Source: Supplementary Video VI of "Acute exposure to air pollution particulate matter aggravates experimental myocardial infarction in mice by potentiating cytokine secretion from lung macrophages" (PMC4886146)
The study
The authors instil a particulate-matter surrogate, Residual Oil Fly Ash (ROFA), into the noses of C57BL/6J mice and examine inflammation, leukocyte behaviour and infarcted hearts. In some mice, alveolar macrophages are first depleted with intranasal clodronate liposomes; PBS-loaded liposomes are the control.

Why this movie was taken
It belongs to a set of three (Videos IV-VI) from the macrophage depletion experiment. By file order it is probably the clodronate plus ROFA mouse, but neither the caption nor the frames name the treatment, so this is unsure. In the study's intravital method, mice are anaesthetised 3 h after exposure, leukocytes are labelled by retro-orbital rhodamine (bright in greyscale), a loop of ileum is exteriorised and a mesenteric vein is filmed. Single panel; the dark horizontal band is presumably the vessel. No clock or scale bar; frame interval not stated. Rolling cells are those slower than erythrocytes; adherent cells stay still for at least 30 s.

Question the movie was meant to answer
How do leukocytes behave in the vessel under this treatment, and how many roll or adhere?

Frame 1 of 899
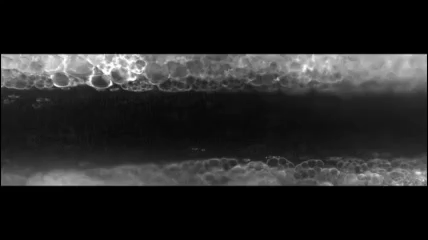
A mesenteric vein crosses the field as a dark, blood-filled channel, bordered by the fat of the mesentery. Adipocytes appear as round cells with bright rims, probably because rhodamine stains their thin cytoplasm while the lipid droplet stays darker. Rhodamine dyes generally accumulate in mitochondria, so leukocytes and platelets can light up while mature mouse erythrocytes, which lack mitochondria, stay dark; the dark lumen is therefore not an empty one.

In venules and veins generally, inflamed endothelium displays selectins that catch passing leukocytes and make them roll, and chemokine-activated integrins binding ICAM-1 then arrest them. The experiment asks whether particles in the lung activate this distant endothelium, and whether alveolar macrophages are needed to send the signal, probably through circulating cytokines. If this is the clodronate plus ROFA mouse, which is unconfirmed, few captured cells would support that role.

At this moment the vein wall holds no dense leukocyte lining. Only a few small bright bodies lie in the lumen, near the upper wall at one end and close to the lower wall midway along, where marginated leukocytes would be expected. They could be rolling, adherent or simply passing; one frame cannot separate these, and adhesion requires 30 s of stillness.

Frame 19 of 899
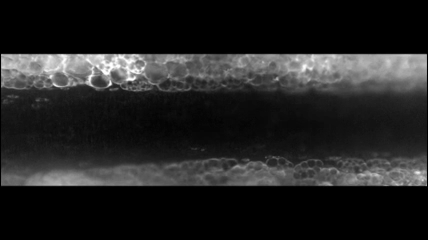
The vein shows no visible leukocyte capture or rolling over this short interval. The few bright bodies inside its outline, near the upper wall at one end and close to the lower wall midway, keep their shape and position relative to the neighbouring adipocytes. That rules out the earlier suggestion that they are cells simply passing, and they show no rolling displacement either. They could be firmly arrested leukocytes, held by integrins against the flow, but they could equally be resident cells or small fat cells in the tissue lying over the vein, which would also stay still. Without a known frame interval, the 30 s adhesion criterion cannot be applied.

No new bright cell settles along either wall, so this stretch of endothelium gives no sign of strong selectin-mediated capture so far. Leukocytes carried at full blood speed could still be crossing as blurs too faint to see, and the unlabelled erythrocytes do not reveal the flow.

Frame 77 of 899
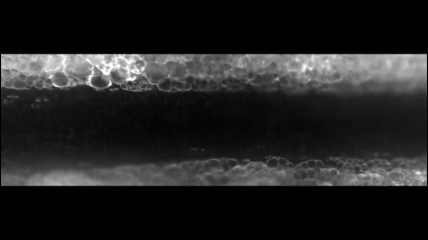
The vein wall still captures no visible leukocytes: no bright cell arrives, rolls along or lets go, and the small bodies inside the vessel outline hold their places relative to the neighbouring adipocytes. A blurred pair beside the fat along the lower wall is just as fixed.

This longer stillness further weakens rolling as an explanation, because selectin bonds form and break continually and a rolling cell should creep downstream. Arrest by integrins remains possible. However, the bodies near the upper wall look like clusters of tiny rings, resembling the small fat cells at the vein's edge more than single compact leukocytes, so at least these are probably perivascular cells overlying the vessel.

The quiet wall fits weakly activated endothelium, but it would also fit sluggish flow delivering few cells, or labelled leukocytes passing too fast or too deep to resolve. It cannot yet be credited to macrophage depletion.

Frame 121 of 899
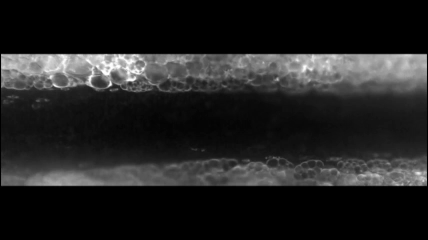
The vein now probably shows its first leukocyte rolling on the endothelium, in stops and starts. A bright body enters the field just below the ring-like clusters near the upper wall and lingers there for two successive images. One image later a round body lies about fifteen cell widths farther along the vessel, almost on the same line, while the first position is empty. It then creeps about half a cell width per image for two steps, becoming brighter and more compact, makes a longer step of nearly two widths, looks dim and stretched, and is gone by the current frame. The adipocytes stay fixed.

If this is one cell, the long skip suggests that its selectin bonds all broke and it rode the near-wall blood before tethering again; the creep is then less than a twentieth of the speed it had when free, as expected while bonds form ahead and break behind. Two cells arriving in succession are possible but less likely in so quiet a vein. It lies about three cell widths inside the upper fat border, so it is probably on the wall facing the objective or the one behind.

Its loss suggests release into faster flow, or a slip out of focus; it did not arrest. Slow cells can therefore be detected here, which makes the otherwise quiet wall more meaningful. The bodies fixed since the start remain in place.

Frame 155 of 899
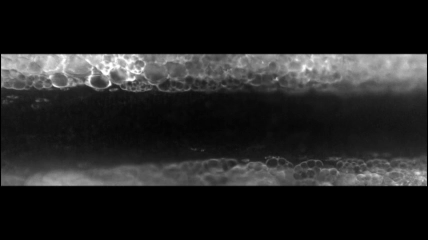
The vein wall returns to quiet after the single probable roller. No further leukocyte visibly follows it along the endothelium, and none settles at either edge. In strongly inflamed venules, selectin-bearing endothelium typically captures cells one after another, so an isolated event followed by this gap suggests that few selectin bonds are forming here, or that few labelled leukocytes are reaching the wall. The faint grain within the lumen shifts without any body keeping its shape or advancing, so it is not evidence of passing cells.

A small elongated body tucked between two adipocytes at the upper edge stays as fixed as the fat itself. Its place in the fat border makes it more likely a perivascular stromal cell or a small fat cell than an adherent leukocyte, and a reminder that stillness alone should not be counted as integrin-mediated arrest.

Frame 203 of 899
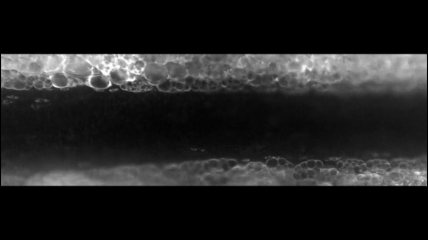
The vein wall stays quiet. No leukocyte visibly rolls along either edge or across the lumen, and none newly arrests, so the single probable roller seen earlier still has no successor. The longer gap strengthens the reading of sparse capture, whether because the endothelium displays little selectin or because few labelled cells reach it. A cell crossing quickly between the sampled moments could still be missed.

The vessel also keeps its calibre: the fat borders on both sides hold their positions, with no visible constriction or dilation. A change in diameter, which could alter wall shear and so the chance of capture, therefore does not explain the quiet. Flow itself remains unmeasured, because the erythrocytes are dark.

The small body near the lower wall and the ring-like clusters near the upper wall remain fixed, adding no evidence of new adhesion.

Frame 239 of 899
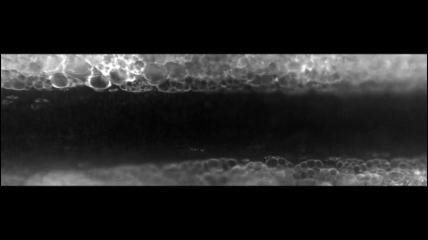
The vein wall stays quiet: no leukocyte visibly rolls along it or newly arrests, so the one probable roller still has no successor. That extends the evidence for sparse capture but cannot say whether the endothelium offers few selectins or the blood delivers few labelled cells.

The small elongated body at the upper fat border keeps its place and shape, and up close it has a pale rim around darker beads, like the neighbouring fat cells. An adherent leukocyte would more likely look compact and might flatten or crawl as its integrins engage, so this body is probably a small fat cell and should not be counted as adhesion. The other fixed bodies are also unchanged, and faint flicker in the lumen forms no trackable cell.

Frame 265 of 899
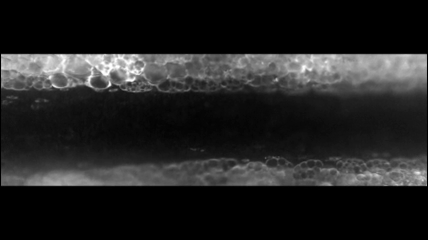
The vein shows no new leukocyte capture: no bright cell rolls along the wall or settles on it, and the small fixed bodies hold their places beside the adipocytes. The lumen shows only faint, unsteady flicker. The single probable roller therefore still stands alone, consistent with sparse selectin-mediated capture or poor delivery of labelled cells, which this interval cannot tell apart.

The fat border helps identify the fixed bodies. Next to a large adipocyte with one dark droplet, a lens-shaped unit holds many small dark droplets within a shared bright outline. It is probably a multilocular adipocyte, as seen in immature or lipid-mobilising fat, or else a tight group of very small fat cells. The ring-like clusters overlying the vein near the upper wall share this texture, which supports reading them as perivascular fat rather than arrested leukocytes. The body near the lower wall is too small to classify this way and remains unresolved.

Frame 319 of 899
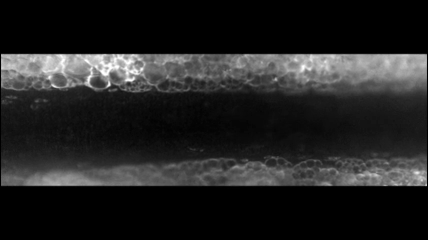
The vein wall does not visibly change: no leukocyte rolls along it or newly arrests, the fat borders keep the same width between them, and the fixed bodies, including the unresolved one near the lower wall, hold their places. The single probable roller still has no successor, so capture remains sparse, through either low selectin display or poor delivery of labelled cells. The lumen turns briefly grainier, but the grain spreads evenly and never gathers into a body that advances, so it is probably recording noise rather than blood cells passing.

The same quiet also bears on platelets, which take up rhodamine too. Inhaled particles promote clotting in other studies, yet no bright aggregate builds on this wall, so the movie shows no sign of a growing thrombus or of large platelet clumps that could help tether leukocytes. Single platelets would probably be too small or fast to see here.

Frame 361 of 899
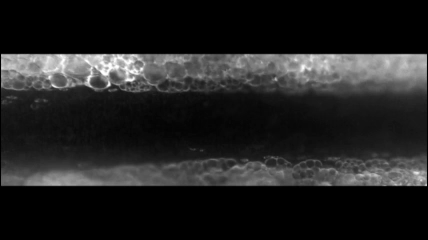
The vein wall does not visibly change. No leukocyte rolls along it, none newly arrests, and the body near the lower wall and the ring-like clusters near the upper wall stay fixed beside the adipocytes. The grain in the lumen fades without any body having moved along the vessel, which supports the earlier reading that it was recording noise rather than blood cells.

The quiet is notable because, in other work, simply exteriorising the gut often makes mesenteric venules capture some leukocytes: handling triggers mast cells and endothelium, and stored P-selectin reaches the endothelial surface within minutes. Here even that background rolling amounts to one probable cell so far. The endothelium may therefore be displaying little P-selectin, but few labelled leukocytes in the blood, or shear too high for selectin bonds to hold, would look the same. Without a matched control vein, the movie cannot assign this quiet to macrophage depletion.

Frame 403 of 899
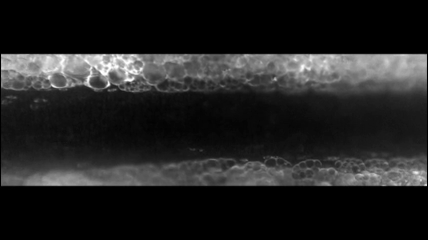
The vein wall does not visibly change. No leukocyte rolls along it or newly arrests, the fat borders keep their spacing, and the small bodies near both walls stay fixed. The single probable roller still has no successor, so capture remains sparse, through either low selectin display or poor delivery of labelled cells.

The outer side of the wall is equally quiet. In inflamed venules elsewhere, arrested leukocytes crawl, cross the endothelium and migrate into the surrounding tissue. Here no compact bright cell emerges beside the vessel or moves between the sharply resolved adipocytes along the upper border, and the small elongated body there neither flattens nor crawls. This interval therefore shows no visible emigration, as expected if few cells arrest. The evidence is limited, because emigration usually takes minutes, the elapsed time is unknown, and the brightly stained fat could hide a labelled leukocyte.

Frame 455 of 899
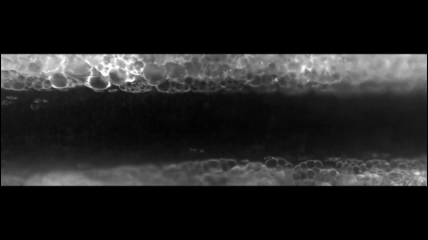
The vein wall does not visibly change. No leukocyte rolls along it or newly arrests, and the small elongated body at the upper fat border, the ring-like clusters and the unresolved body near the lower wall all hold their places. About halfway through the movie, capture still amounts to one probable roller.

The blood itself limits how much of the endothelium this quiet describes. Haemoglobin absorbs strongly at the green-yellow wavelengths where rhodamine dyes are usually excited and emit, so the packed erythrocytes probably hide the deep wall as well as being unlabelled themselves. The earlier roller was therefore more likely on the wall facing the objective than on the one behind, which my earlier note left equally open. The absence of rolling is best supported for that near wall and the in-focus edges; leukocytes captured on the deep side could go uncounted.

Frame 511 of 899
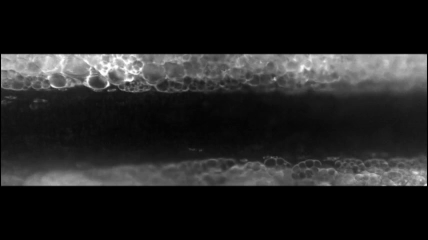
The vein wall still shows no new capture. No leukocyte rolls along either edge or newly arrests, and the ring-like clusters and small fixed bodies keep their places beside the adipocytes. The very faint, rounded mottling in the lumen, beyond the clusters, is no arriving cell either: the same pattern has been there since the start and follows the slow drift of the fat. It is probably texture in the vessel wall or in the thin tissue over it, or structures there lying out of focus, so it should not be counted as a second roller.

The cells give a rough sense of scale. The vein is three to four times as wide as the largest sharp adipocytes beside it, and about fourteen times as wide as the earlier roller. Mouse fat cells are often tens of micrometres across and a leukocyte roughly ten, so both comparisons point to a vein well over 100 micrometres wide, not a small postcapillary venule. In such a wide vessel most leukocytes travel far from the wall, so sparse contact could add to the quiet alongside low selectin display.

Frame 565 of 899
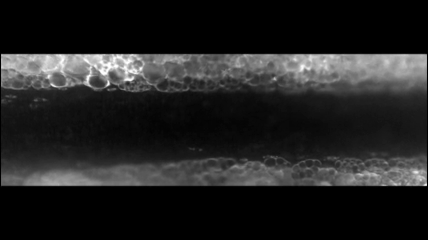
The vein wall does not visibly change. No rounded body advances along the vessel, and the faint, fixed mottling in the lumen goes on following the tissue. The count therefore stays at one probable roller, with no new arrest, and the small bodies near both walls remain fixed.

The timing gives this quiet some meaning. In other work, cytokines such as TNF and IL-1 induce endothelial cells to make E-selectin, which supports especially slow rolling, within a few hours. Filming began about 3 h or more after exposure, so a strong early lung-derived cytokine signal could have had time to act. The absence of slow, easily tracked rollers here is consistent with little such induction, but a late or weak signal, or too few labelled leukocytes reaching the wall, would look the same.

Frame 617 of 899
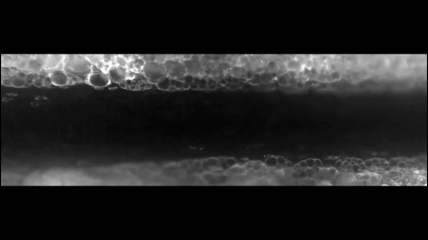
The vein wall shows no new capture: no leukocyte rolls along it or newly arrests, so the count stays at one probable roller. A very faint round outline deep within the lumen has held its place in the tissue since the start instead of creeping downstream, so it is not a second one.

The mesentery slides sideways across the vessel axis by about half a leukocyte's width, probably from breathing, gut motility or settling of the preparation. The tissue at the cluster end moves farthest and the fat at the other end least, so it bends a little rather than moving rigidly, while the vein keeps nearly the same width. The small bodies near both walls travel with it. They are therefore anchored rather than suspended in blood, though a leukocyte held by integrins would ride along too. Shape helps more: beside the upper cluster, one body keeps a thin rim around a darker centre, as expected for a lipid droplet ringed by stained cytoplasm. A leukocyte's unstained nucleus could give a similar ring, but the match to neighbouring fat supports a small perivascular adipocyte. The body near the lower wall remains unresolved.

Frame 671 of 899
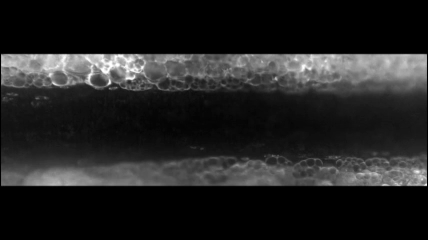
The vein wall does not visibly change. No leukocyte rolls along it or newly arrests, the fat borders keep their spacing, and the faint texture in the lumen stays in place or flickers without forming a cell that moves downstream. The count remains at one probable roller, consistent with low selectin display or with few labelled cells reaching the wall.

The small fixed bodies also attract no company. In other work, an arrested leukocyte can help capture passing ones, because its PSGL-1 binds L-selectin on theirs, so adherent cells often gather neighbours just downstream. Nothing joins the bodies near either wall here, and the elongated one at the upper fat border keeps its beaded, rimmed shape. This fits tissue cells lying outside the blood slightly better than leukocytes held by integrins. The evidence is weak, though, since too few passing leukocytes would also leave a truly adherent cell alone.

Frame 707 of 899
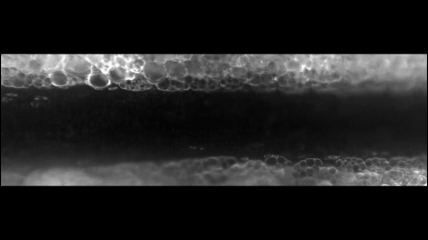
The vein wall does not visibly change. No leukocyte rolls along it or newly arrests, the faint mottling in the lumen forms no cell that advances, and the small bodies near both walls stay fixed beside the adipocytes. The count remains at one probable roller.

Poor delivery, the standing alternative to low selectin display, could itself have a biological cause. In other work, inflamed lungs hold back neutrophils, which stiffen when activated and lodge in the narrow alveolar capillaries, and this could leave fewer in the circulation. The opposite pull also exists: mediators from particle-loaded macrophages, such as IL-6, speed the release of granulocytes from the bone marrow (PMC3766602). Retention and release would compete in an exposed mouse, and losing the macrophages should weaken the release. Which would win is a guess this movie cannot test; a blood leukocyte count, together with the number of cells passing through the vein, would help separate scarcity from an endothelium that is simply not capturing cells.

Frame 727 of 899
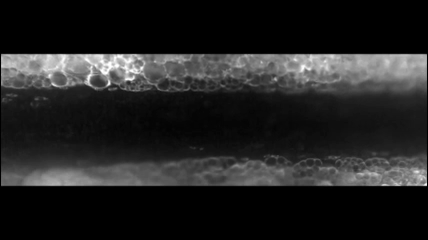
The vein wall does not visibly change. No leukocyte rolls along it or newly arrests, the lumen shows only flicker, and the small bodies near both walls stay fixed beside the adipocytes. The count remains at one probable roller.

If this is the clodronate mouse, which is still unconfirmed, the quiet would have a plausible origin in the lung. In other work, macrophages engulf the liposomes and convert clodronate into a non-hydrolysable ATP analogue, which blocks the mitochondrial ADP/ATP exchanger and kills them. Particles arriving afterwards would meet fewer cells able to release TNF, IL-1 or IL-6, so less cytokine might reach this distant endothelium. Airway epithelium can also respond to the metals in ROFA, however, so depletion need not silence the lung completely. The movie shows only the vein, and low capture here cannot reveal which step, if any, was interrupted upstream.

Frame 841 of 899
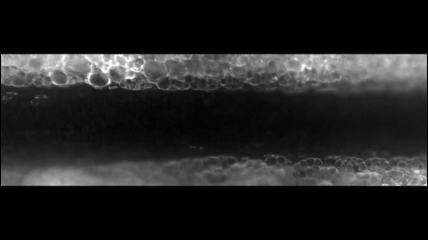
The vein wall does not visibly change. No leukocyte rolls along it or newly arrests, and the fixed bodies share a slight drift with the adipocytes, so the tissue carries them along. The count remains at one probable roller.

With the movie nearly over, the unknown clock limits what this means. At a video rate near 30 frames per second, everything so far would span about 28 s, so one roller would be roughly two per minute. Over several minutes, the same count would mean almost no selectin-mediated capture. My earlier "sparse" therefore describes this recording, not a measured rate, and the lack of crawling, emigration or clot growth would mean little over half a minute. Each distinct image also lasts about six file frames, so at that rate the vein is seen only about five times a second, and leukocytes carried at full blood speed could cross much of the field between images.

The fixed bodies might also fall just short of the 30 s adhesion criterion, or pass it easily. Even then, those resembling perivascular fat would not count as integrin-arrested leukocytes, and the one near the lower wall remains unresolved.

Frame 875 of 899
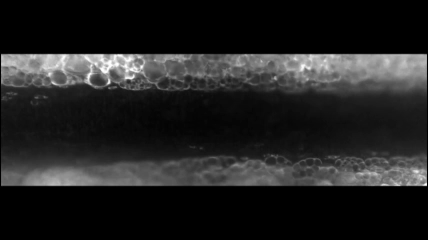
The vein wall does not visibly change. No leukocyte rolls along it or newly arrests, the faint mottling in the lumen comes and goes without forming a cell that advances, and the bodies near both walls stay fixed beside the adipocytes. With the recording almost over, the sampled frames give one probable roller, no new arrest and one unresolved still body near the lower wall.

This fits an endothelium displaying few selectins, so that passing leukocytes seldom slow enough to sense chemokines and engage integrins. Too few labelled cells reaching the wall remains an equal alternative. If this is the clodronate plus ROFA mouse, the result is compatible with alveolar macrophages being needed to activate distant vessels, but one vein cannot show it. That would take matched PBS-liposome mice, with and without ROFA, filmed at known flow and with circulating leukocytes counted.

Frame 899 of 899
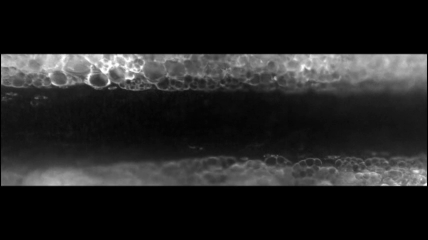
The vein wall ends the movie as quiet as it has been since the single probable roller: no leukocyte rolls along it or newly arrests, and the lumen shows only faint flicker. The final count from the sampled frames is one probable roller and no convincing adhesion.

The last unresolved body, near the lower wall, now looks a little less like a leukocyte. It is a short row of tiny bright beads lying along the vessel, and similar beaded rows sit at the fat border farther along the same wall. That resemblance suggests a perivascular cell with small lipid droplets, though an arrested leukocyte or small cluster is not excluded.

The vein therefore behaves like one with little selectin-mediated capture and hence few chances for integrin arrest, or one receiving few labelled leukocytes. Either would be compatible with macrophage depletion blunting a lung-derived signal, but treatment, flow and elapsed time remain unknown.

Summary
Inflamed venous endothelium displays selectins that make passing leukocytes roll, then chemokine-activated integrins arrest them. The study asks whether particles in the lung switch on this distant wall, and whether alveolar macrophages are needed for the signal.

From frame 1 to 899, a wide mesenteric vein bordered by rhodamine-bright adipocytes held a dark lumen of unlabelled erythrocytes. Between frames 79 and 113 one leukocyte probably rolled in stops and starts: a body paused where the field begins, a round body appeared about fifteen cell widths farther along almost the same line, crept about half a width per image, sped up, dimmed and was gone by frame 115. It may have been two cells. No successor appeared; the faint mottling in the lumen was there from the start and moved with the tissue. The small bodies near both walls stayed anchored, including when the mesentery slid sideways by about half a cell width around frames 561 to 621. Most resemble perivascular fat, though the one near the lower wall remains uncertain. The vein nearly kept its calibre, and no clot or emigrating cell was seen. The endothelium therefore captured little, through low selectin display or poor delivery of labelled leukocytes. Elapsed time is unknown.

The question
Leukocytes interact very little with this vein: one probable roller, at most two, and no convincing adhesion. The rolling is shown by frames 79 to 113; the quiet wall by frames 203, 403, 671 and 899; the bodies present in frame 1 and still there in frame 899 are probably tissue cells. The two companion movies (IV and V) have the same number of frames and similar framing, so they show what could have been seen. The vein in V carries about thirty visible leukocytes at a time, many rolling across the field and several standing still. The vein in IV carries only a few at a time, with intermittent rollers and one compact cell that stays still throughout. This vein is quieter than either. The movie answers partly: it supports sparse visible capture, but gives no rate, cannot apply the 30 s adhesion criterion without a clock, and could miss fast or deep cells. If this is the clodronate plus ROFA mouse and V is its macrophage-bearing counterpart, the result is compatible with macrophages being needed, but the treatments are not named and one vein per condition cannot show it.

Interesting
The roller's skip may be a leukocyte losing all its bonds and catching the wall again. Its creep was less than a twentieth of the skip's speed, so if this was one cell it reports both captured and free near-wall motion. I am fairly sure of the two positions, less sure of the single identity. Faster imaging with one sparse leukocyte label would settle it, and blocking P-selectin should remove the creep.

Ring-like clusters and a beaded row lie within the vein's outline and move with the tissue. They are probably perivascular lipid-bearing cells, which could be miscounted as adherent leukocytes; the still leukocyte in movie IV is, by contrast, a single compact spot. I am fairly sure for the upper clusters, less so for the lower row. Optical sectioning with CD45, CD31 and perilipin labels would place them inside or outside the endothelium.

Even the rolling often provoked by surgery is nearly absent. In exteriorised cremaster muscle, mast cell products released by handling bring P-selectin to the venule surface within minutes (PMC4396399). This endothelium might display little P-selectin, or wide calibre and few circulating leukocytes might limit contact; I cannot choose. Luminal P-selectin labelling, blood counts, flow tracers and a histamine challenge would separate these.

